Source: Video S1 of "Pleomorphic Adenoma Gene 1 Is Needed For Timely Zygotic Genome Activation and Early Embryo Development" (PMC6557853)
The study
The authors ask whether PLAG1, a transcription factor known from cancer and growth, has a role in preimplantation development and in zygotic genome activation, when the embryo's own genes are switched on (in mice the major wave is at the 2-cell stage). They use Plag1 knockout mice, breeding tests, single-embryo RNA-seq and time-lapse imaging.

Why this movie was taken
It is the representative wild-type (WT) control; a companion movie shows embryos from Plag1 knockout mothers crossed with WT males. Zygotes from superovulated females were cultured in a live-cell imaging incubator on a Nikon Ti-E microscope and imaged every 30 min. Single greyscale view; no fluorescent marker is described. Printed labels give the genotype, elapsed hours (0 to 89 h) and counters for the time spent in the 2-cell stage. Scale bar 100 µm.

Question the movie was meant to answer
How do WT mouse embryos develop in culture from the zygote onward, and how long do they spend at each cleavage stage, particularly the 2-cell stage?

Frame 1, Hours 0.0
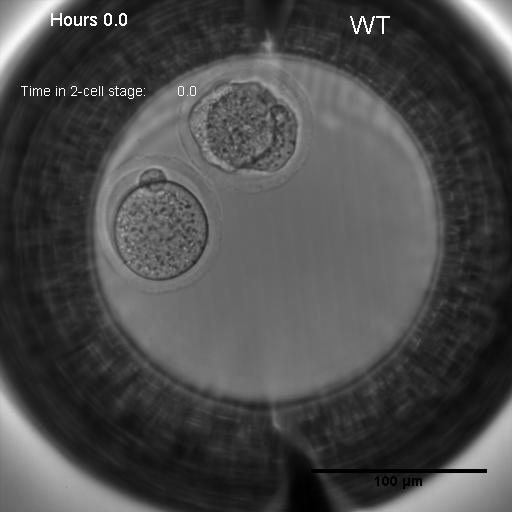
Two mouse embryos share a culture well, each inside its zona pellucida, the glycoprotein shell that holds the blastomeres together until hatching. A zygote begins with maternal mRNAs, proteins and mitochondria stored in the oocyte. After fertilization, the maternal and paternal pronuclei replicate their DNA and come together for the first mitosis. Cleavage then divides the cytoplasm without growth. In mice, a minor wave of transcription starts in the zygote and the major wave comes at the 2-cell stage, as maternal transcripts are cleared. Leaving that stage depends on the new transcription, so its length is a useful readout of how well the embryo takes over control. This wild-type culture sets the normal timing against which loss of maternal PLAG1 can be judged.

The lower egg is still one cell: its smooth, taut cortex encloses evenly granular cytoplasm, and a polar body sits in the perivitelline space, showing that a meiotic division has been completed. I cannot make out pronuclei in this focal plane, so fertilization is presumed from the zygote collection. The upper embryo is probably just finishing its first cleavage: its lobed outline fits two daughters lying over one another, with a dark boundary between them and a pale rim where only one cell lies in the light path. Fragmentation cannot be excluded from one frame, but the 2-cell counter beside it starts at zero here, so the authors score it as newly divided.

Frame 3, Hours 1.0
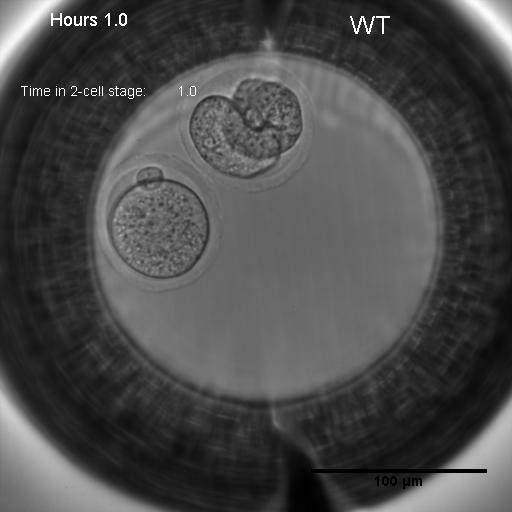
The upper embryo is finishing its first cleavage and settling into the 2-cell stage. The lobed, ruffled outline at the start was most likely late cytokinesis, when an actomyosin ring pinches the zygote in two and the cortex is under uneven tension. Over the hour the cortex smooths and a deep cleft separates two rounded blastomeres. They lie partly over one another inside the zona, so the dense zone is probably where light crosses both cells rather than condensed cytoplasm. A small body in the cleft is probably a polar body.

The 2-cell counter has run since the first frame and reads 1.0 h, so it follows this embryo. Nuclei are probably reforming in the daughters, ahead of DNA replication and the major genome activation, but none is clearly resolved.

The lower egg remains one cell with its polar body, so the two are not synchronous.

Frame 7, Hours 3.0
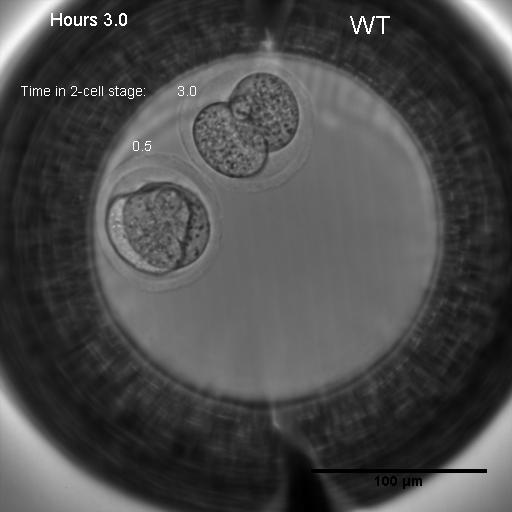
The lower egg has now cleaved, which supports its having been a fertilized zygote. It stayed round until 2.0 h and then divided within a single half-hour interval, and its own 2-cell counter now reads 0.5 h. Pronuclei were probably missing because their envelopes had already broken down: the first mouse mitosis is known to be long, around two hours, while furrow ingression is quick. Its daughters overlap along the viewing axis, giving the same lobed outline and dense central zone that the upper embryo had when its count began. That strengthens the reading of that shape as normal early cleavage. The polar body is no longer visible, probably hidden by the daughters.

In the upper embryo, the blastomeres round up and slide to a more side-by-side position within the zona, as the cortex presumably relaxes from cytokinesis into interphase. The two embryos entered the 2-cell stage 2.5 h apart, so each needs its own clock.

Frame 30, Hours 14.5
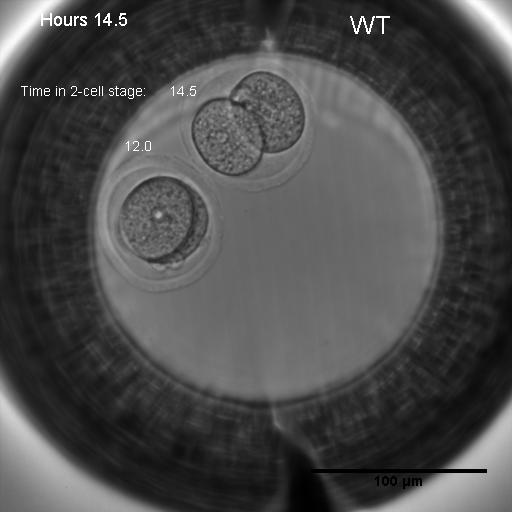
Both embryos remain in a long second interphase, with no division in 11.5 h. In mice, 2-cell blastomeres replicate their DNA within several hours and then spend most of the cycle in an extended G2, while the major genome activation builds the transcripts needed for the next cleavage. These counters, 14.5 and 12.0 h, therefore probably span that handover, though transcription itself is invisible here.

A small ring becomes clearer in one upper blastomere, and a bright spot persists in the front lower one. These may be nucleolar precursor bodies within interphase nuclei, but no nuclear envelope is resolved and a refractile inclusion is possible.

The lower pair gradually turns inside its zona until one cell almost covers the other. The pale crescent disappears as the overlap changes, supporting an optical origin for the dense zone. The polar body reappears by 5.0 h, so it was hidden, and later shifts around the margin. Smooth, intact cortices argue against degeneration, so the lack of division looks like normal cell-cycle length rather than arrest.

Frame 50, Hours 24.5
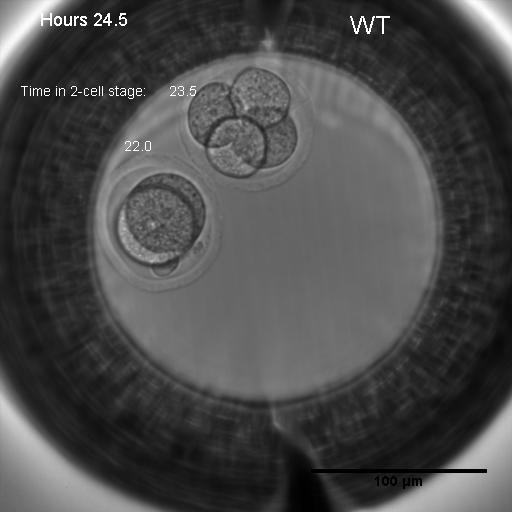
The upper embryo completes its second cleavage: the two blastomeres become four smaller, rounded cells inside the same zona. The sisters divide one after the other. Both are whole at 23.0 h, one has split by 23.5 h while the other is still undivided at 24.0 h, and the second has split by 24.5 h, so the embryo passes through about an hour with three cells. Its counter stops at 23.5 h, so it marks exit from the 2-cell stage by the first blastomere, not arrival at four cells. After a day of interphase, a gap this short still suggests sister cells on similar cell-cycle clocks. The daughters' reduced diameter fits volume being halved without growth. In mouse embryos, blocking transcription arrests development at 2 cells, so this division implies that genome activation was sufficient. Dense patches in the new cells follow their overlaps.

The lower embryo remains at 2 cells after 22.0 h. Having started 2.5 h later, it is not yet delayed. Its pale crescent returns as the pair turns again. The bright spot stays near the centre of the front cell, so light focused by that rounded cell now seems as likely as a nucleolar body.

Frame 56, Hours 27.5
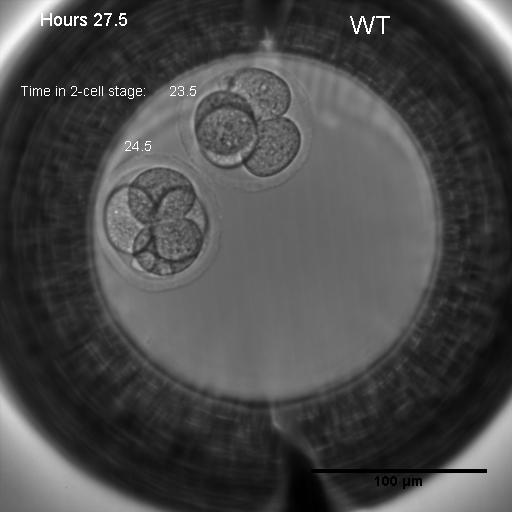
The lower embryo now makes its second cleavage, so both wild-type embryos have passed the step that requires genome activation. Its blastomeres are undivided at 26.5 h. By 27.0 h a furrow splits the front cell, and by 27.5 h the pair has become about four overlapping cells, so the sisters divide within roughly an hour, as in the upper embryo. Its counter stops at 24.5 h against 23.5 h, so most of the gap between the embryos was inherited from the first cleavage. Small rounded profiles at the margin are probably polar bodies, though minor fragments are possible.

The front cell's bright spot fades by 26.5 h while the cell stays round. That favours a nucleolar body lost at mitotic entry over my lens explanation, though focus could contribute.

In the upper embryo, the four cells slide into a more overlapping packing without dividing, with clear boundaries and no compaction. Dots in one cell may be nucleoli of a re-formed nucleus.

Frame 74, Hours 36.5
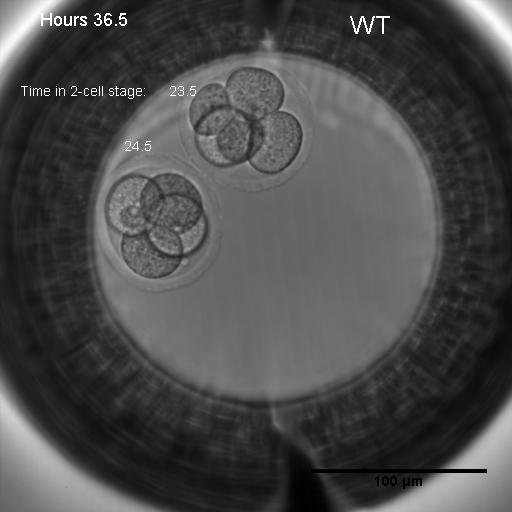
The upper embryo begins its third cleavage, after holding at four cells from 24.5 h to 35.5 h. By 36.0 h one cell of its stacked pair has been replaced by two smaller daughters beside and across a full-sized neighbour, making about five cells, and the count is unchanged at 36.5 h. The front daughter's diameter is roughly four-fifths of the undivided cell's, as expected when volume is halved without growth. This 4-cell stage therefore lasts about 11–12 h, half the 2-cell stage, consistent with the long G2 of genome activation being a one-off. Division is now asynchronous, as is common once mouse blastomeres cycle more independently. A bright spot in the full-sized neighbour is still visible at 36.0 h, after its partner divided, and is gone at 36.5 h. That fits a nucleolus lost as this cell in turn enters mitosis, though overlap could hide it.

The lower embryo stays at four cells, as expected given its later start, while its blastomeres settle into tighter, probably tetrahedral packing. A small round profile now over one cell is probably a polar body moved from the margin, though a nucleus is possible. Smooth, distinct outlines show no compaction in either embryo.

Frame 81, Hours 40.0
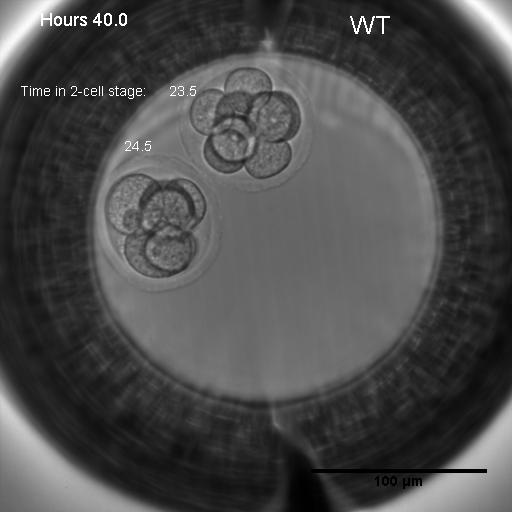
The upper embryo completes its third cleavage, reaching about eight cells as its blastomeres divide in turn. After the first division at 36.0 h, two more blastomeres split almost together by 37.5 h; the last full-sized cell is still round at 38.0 h and has divided by 38.5 h. The round thus spreads over about 2.5 h, against about an hour for the second cleavage, so small cell-cycle differences are probably accumulating. Small spots appear in several daughters from 38.5 h, probably nucleoli in re-formed nuclei.

The lower embryo now enters the same round: one cell has divided by 39.0 h and a second by 40.0 h, giving about six cells. Its 4-cell stage lasted about 11–12 h, so it keeps a lag of about 3 h. The small body slides to the edge of an undivided blastomere, favouring a polar body over a nucleus.

Cells remain round and distinct. In mice, E-cadherin-dependent compaction normally comes later in the 8-cell stage.

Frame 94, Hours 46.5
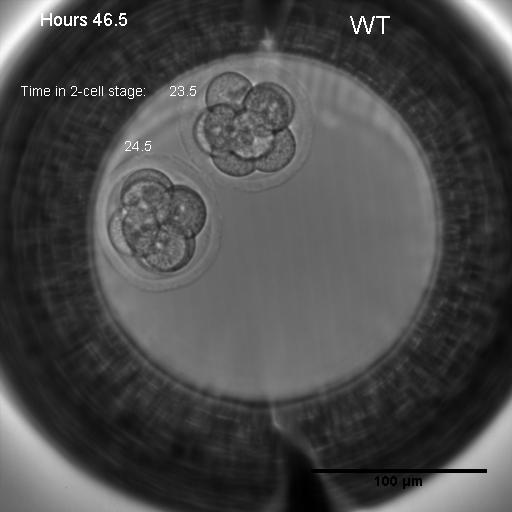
The lower embryo completes its third cleavage, and both embryos then hold at about eight cells. One full-sized cell remains at 41.0 h and has divided by 42.0 h, so the round takes about 3 h, as it did in the upper embryo. The lower embryo finishes about 3 h later, keeping the lag set at first cleavage.

With no division visible afterwards, the blastomeres rearrange. The upper embryo's front cell slides inward from about 43.0 h and its circular outline becomes angular against its neighbours; by 46.5 h the central boundaries are harder to trace. The lower embryo's cells draw into a similar cluster. This probably reflects growing cell–cell contact ahead of compaction, which in mice depends on E-cadherin and actomyosin tension, although overlap could also blur the borders. Outer cells still bulge separately, so neither embryo is fully compacted. Bright or dark spots in several cells are probably nucleoli, consistent with interphase.

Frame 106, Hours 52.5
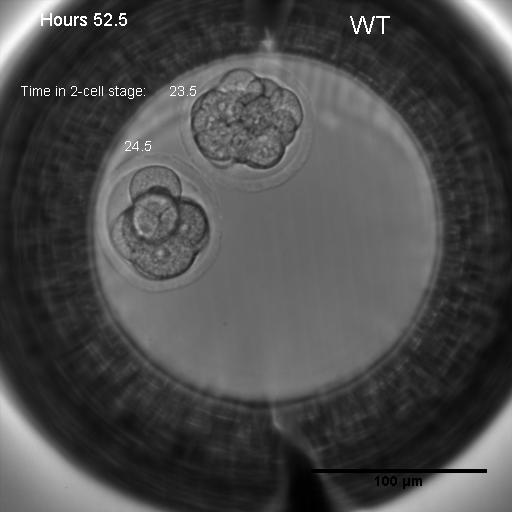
The upper embryo passes through its fourth cleavage before it has compacted, while the lower embryo enters the same round from a partly compacted state. In the upper embryo, one blastomere has already split by 48.0 h, leaving a bright cleft between its daughters, and a front blastomere rounds up sharply at 48.5 h, probably in mitosis. Many smaller cells appear by 49.5–50.5 h, likely approaching sixteen, though overlap prevents an exact count. From its last third-round division to this first fourth-round one it spent about 9.5 h, longer than the 7 h reported for wild-type embryos in another study (PMC8096435), where compaction largely progressed within that time. By 52.5 h the daughters flatten together and their borders blur, suggesting compaction is under way, although outer cells still bulge.

The lower embryo compacts further before dividing: from 47.5 to 51.5 h its clefts fill and its outline becomes nearly round, supporting my earlier reading of growing adhesion, while probable nucleoli mark interphase nuclei. By 52.5 h two cells have abruptly rounded out of the mass, still too large to look like new daughters. Mitotic cortical tension probably peels them from their neighbours, locally reversing compaction; mouse blastomeres are known to round up and bulge out of compacted embryos at this division (PMC2781390). Bright spots in neighbouring cells suggest these remain in interphase. The lag is now about 4–5 h.

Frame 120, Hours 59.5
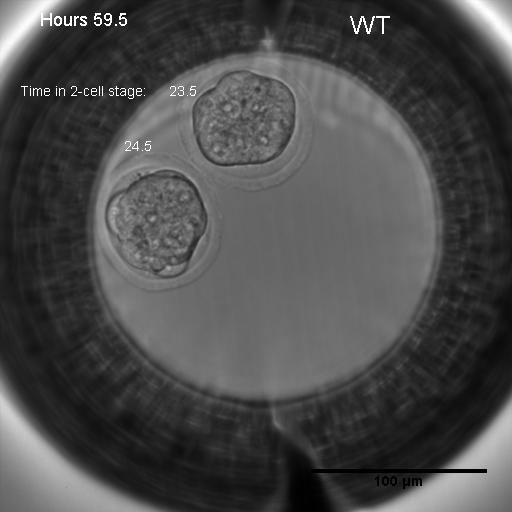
Both embryos now seal into morulae, and compaction becomes the dominant process. The upper embryo, already past its fourth cleavage, pulls together steadily: its outer bulges flatten from 55.0 h, and by 59.5 h it is a smaller, smooth-edged mass with individual borders mostly lost. In mouse embryos, actomyosin tension at the cell–medium surface, coupled through E-cadherin contacts, drives this flattening, while outer cells polarize and start toward trophectoderm; polarity and fate are not visible here.

The lower embryo first loosens further. By 53.5 h most of its cells are rounded and separate, so those I placed in interphase soon followed their neighbours. Small daughter cells are clear by 54.0 h, and the cluster recompacts by 58.5 h. This supports mitotic rounding as a temporary reversal of adhesion. A pale cell or fragment at its edge and a few small marginal profiles remain outside the smooth mass.

Scattered spots in both are probably interphase nucleoli. No blastocoel is visible yet.

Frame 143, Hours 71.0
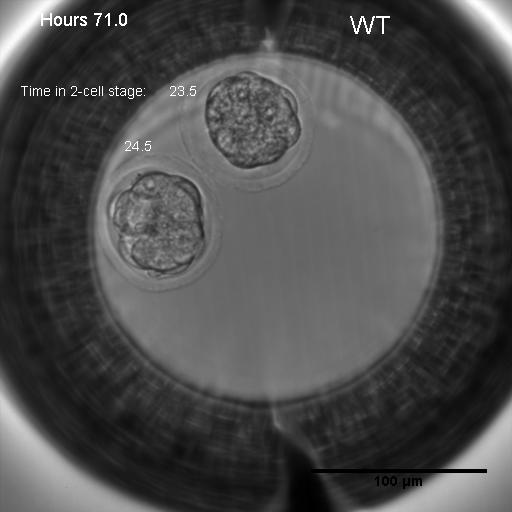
The upper morula opens and reseals, most likely during its fifth cleavage. It is smooth to 60.5 h, cells start to bulge at 61.0 h, and deep clefts separate them by 61.5 h. The clefts fill by about 64.0–65.0 h, and by 71.0 h the mass is compact again, with finer, denser texture that suggests more, smaller cells. This comes about 12–13 h after its fourth cleavage, fitting mitotic tension that briefly overrides E-cadherin adhesion. The 16- to 32-cell count is inferred, because overlap hides individual divisions. The mass also tightens as it reseals: its projected width falls by about 6% between 59.5 and 71.0 h, so the cells pull closer or round up rather than taking in fluid.

The lower morula first tightens and rounds, with probable nucleoli visible in many cells through 67.0 h. At 67.5 h a cell bulges from its surface and the margin notches, and the mass is strongly lobed by 71.0 h. It is probably entering the same round, about 6.5 h behind, so the lag has widened since the 2-cell stage. The smooth, pale domains could instead be early fluid pockets, but none is a clear cavity.

In mouse, these divisions help allocate inner and outer cells; position and fate cannot be resolved here.

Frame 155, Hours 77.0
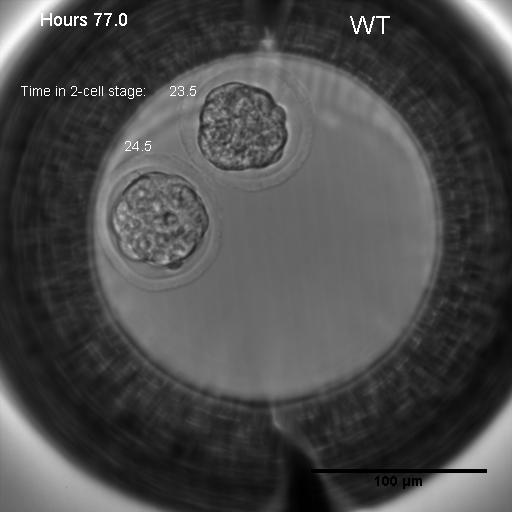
The lower embryo recompacts after its probable fifth cleavage, while the upper one holds as a dense morula and then contracts slightly. In the lower embryo, the deep lobes of 71.0 h fill by about 73.0–74.0 h, leaving a round, smooth mass by 75.0 h. Many evenly scattered spots and small rings appear, probably nucleoli in numerous interphase nuclei, though some could be vesicles. The large pale domains disappear rather than merging, which favours rounded mitotic cells over early fluid pockets. A small body stays outside the sealed cells, probably a polar body or an excluded fragment.

The upper embryo changes little until 75.0 h, then narrows by roughly 4% by 77.0 h and becomes bumpier, widening the space beneath an unchanged zona. Cortical contraction, loss of fluid from tiny intercellular spaces, or another mitotic round could explain this. In mice, cavitation starts only once the fifth round of divisions has begun (PMC8096435), as sodium transport draws water between cells behind a tight-junction seal, but neither embryo shows a clear blastocoel yet.

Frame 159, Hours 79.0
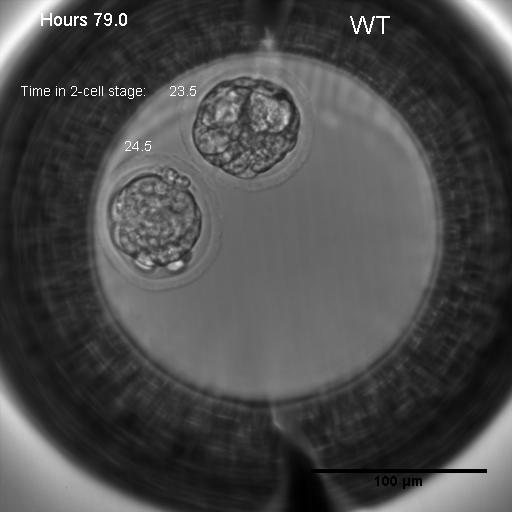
The upper embryo begins cavitation, turning from a solid morula into an early blastocyst. It is still dense at 77.5 h; pale domains appear by 78.0 h and enlarge, and by 79.0 h two large pockets flank a dark partition, with a third beside them. Its diameter grows by about 15% within an unchanged zona, roughly a 50% volume gain if it is near-spherical, so water is entering rather than cells merely rounding. In mice, Na⁺/K⁺-ATPase in the outer epithelium drives water inward behind tight junctions, and microlumens open at cell contacts throughout the embryo and coalesce over 2–3 h (PMC6912163). These separate pockets fit that intermediate, though some could be intracellular vacuoles. The contraction at 77.0 h now looks like a prelude to cavitation more than another mitotic round.

The lower embryo stays solid, narrowing slightly. Small vesicles gather outside it from 78.0 h, and bright bodies bulge opposite by 78.5 h. These are probably blebs or excluded fragments, though small fluid pockets are possible at the bright bulges.

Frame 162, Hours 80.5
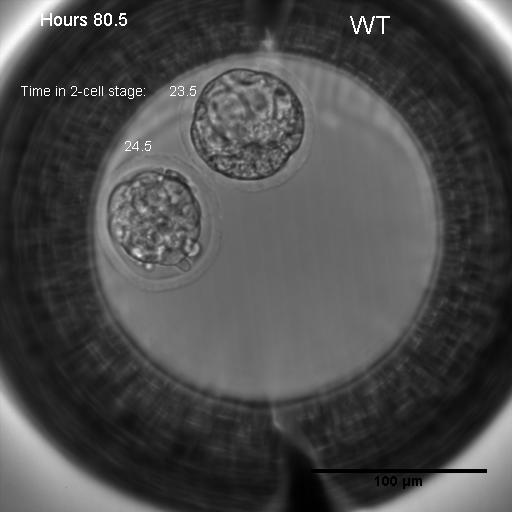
The upper embryo's fluid pockets merge into what looks like one dominant blastocoel, so it is now an expanding blastocyst. The dark partition between the two largest pockets is fading at 79.5 h and is largely gone by 80.0 h, leaving a broad pale region bounded by a thin cell layer. This supports my reading of them as intercellular lumens rather than vacuoles. A dense, granular cell group gathers at one pole, probably the inner cell mass with its overlying trophectoderm, though fate is unlabelled. Diameter grows another 10%, roughly a third more volume, and the perivitelline space narrows, so the outer epithelium must seal well enough to retain fluid. Curved lines across the cavity are probably trophectoderm cells above or below focus, or remaining septa.

The lower embryo does not enlarge and forms no clear cavity. Its interior becomes more coarsely mottled, perhaps with microlumens or vesicles, while its marginal bodies shift and a pale protrusion appears by 80.5 h, probably a bleb.

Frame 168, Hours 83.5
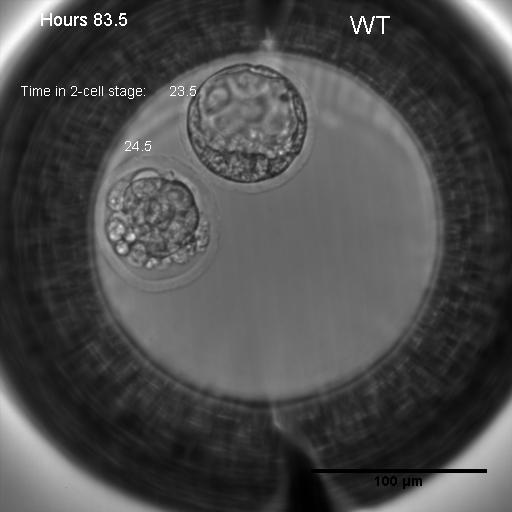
The upper blastocyst briefly collapses, then refills and expands beyond its earlier size. At 81.0 h it narrows by about a tenth and a notch forms beside the dense pole, probably from a transient leak at tight junctions or actomyosin contraction. It regains its size by about 82.5 h and is about 7% wider than before by 83.5 h, so the epithelium has resealed while ion-driven water entry continues. The dense pole, probably inner cell mass, flattens into a crescent. Pale outlines over the cavity are probably stretched trophectoderm cells.

The lower embryo breaks up rather than cavitating. From 81.5 to 82.5 h rounded bodies of uneven size crowd its margin, and by 83.5 h they surround a smaller, smooth-edged core. Many are only about a tenth to a fifth of the zygote's diameter, whereas a blastomere at the 32-cell stage should be near a third. That favours blebbing, fragmentation or dying cells over synchronized mitotic rounding; cell death is unlabelled. The core may still be viable. A near-normal 2-cell duration therefore did not guarantee a blastocyst on this schedule.

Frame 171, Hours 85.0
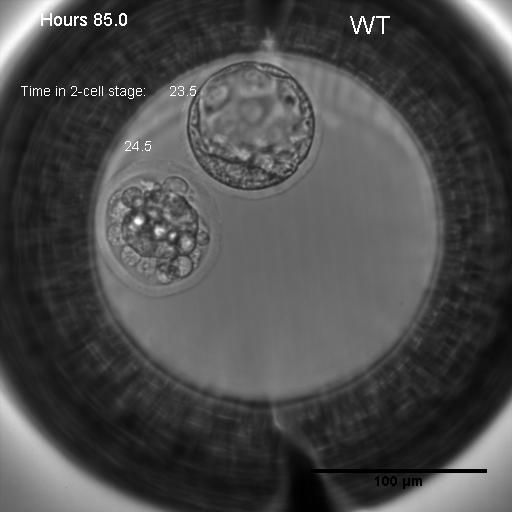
The upper blastocyst keeps inflating and is now pressing on its zona. Its diameter rises steadily by about 7%, or nearly a quarter more volume if near-spherical, with no second collapse. It is now about 1.3 times as wide as its neighbour was as a zygote. The printed bar would make it about 64 µm, but the same bar makes that zygote only 49 µm against 70–80 µm known for mouse oocytes (PMC4728387), so the bar probably understates true size and ratios are safer. The trophectoderm therefore seems to have resealed well enough to hold pressure. The perivitelline gap is almost gone and the zona's outer edge moves outward with the embryo, so the shell is probably stretching and thinning. The dense pole, probably inner cell mass, spreads into a thinner crescent as the cavity grows; no hatching is visible.

The lower embryo continues to degenerate. A pale cap at its margin balloons to over a third of the zygote's diameter at 84.0 h, larger than a single cell should now be, and is gone by 84.5 h, when granular material fills the space around the core. This favours a blister that burst or retracted over a dividing cell. Rounded bodies change within each half hour, suggesting active blebbing, while the once smooth core becomes coarse, darker and refractile. That weakens my suggestion that it might still be viable, though death remains unlabelled.

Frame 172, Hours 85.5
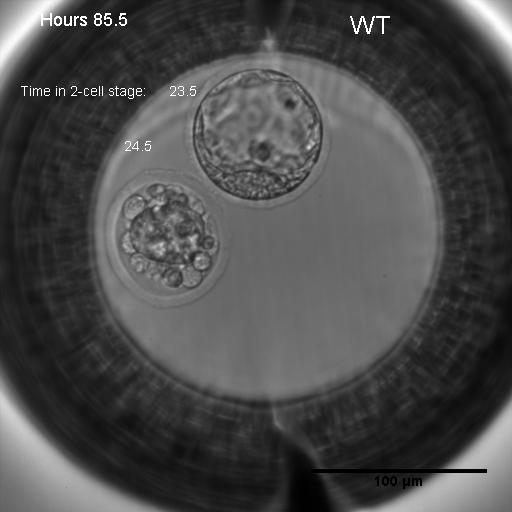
The upper blastocyst keeps expanding, but this step is small: its diameter grows only about 2%, to roughly 1.3 times the zygote's. The trophectoderm is therefore still holding fluid, and the stretched zona probably resists further swelling; no breach is visible. The dense pole now appears as a compact, granular lens with a smooth domed edge facing the blastocoel, strengthening its reading as inner cell mass. My description of a thinning crescent may partly have reflected viewing angle, since a slight turn or focus change would give the same difference. A dark, round body about a fifth of the zygote's diameter appears over the cavity near this pole. It could be a trophectoderm cell rounding for mitosis, or a dying cell.

The lower embryo goes on blebbing without recovering. The pale bleb nearest its neighbour is gone, and rounded bodies have rearranged around the core within the intact zona. The largest are about a quarter of the zygote's diameter, near the size expected of a whole cell at the 64-cell stage, so some may be shed blastomeres rather than blebs. The core keeps its size but looks uniformly coarse and granular, consistent with continuing degeneration.

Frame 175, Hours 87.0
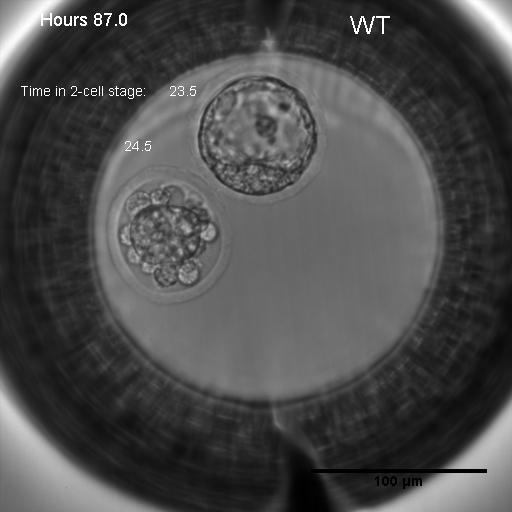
The upper blastocyst undergoes a second partial collapse after its expansion stalls. Its diameter holds nearly steady until 86.5 h, then drops by about a tenth from its peak by 87.0 h, a loss of about a quarter of its volume if near-spherical. A drop this fast suggests blastocoel fluid escaping through briefly opened tight junctions, possibly aided by actomyosin contraction. In mouse blastocysts, rising pressure and trophectoderm mitosis can both trigger such leaks. The perivitelline gap reopens, the zona partly recoils and the trophectoderm edge looks thicker and bumpier, all consistent with released tension. The probable inner cell mass also deepens, and no hatching is visible.

The dark body over the cavity shifts away from this cell mass and gains a small satellite. Its persistence for 1.5 h makes a dying cell or debris more likely than the mitotic cell I suggested, though division is not excluded.

The lower embryo keeps exchanging rounded bodies around a coarse core of unchanged size, with no recovery.

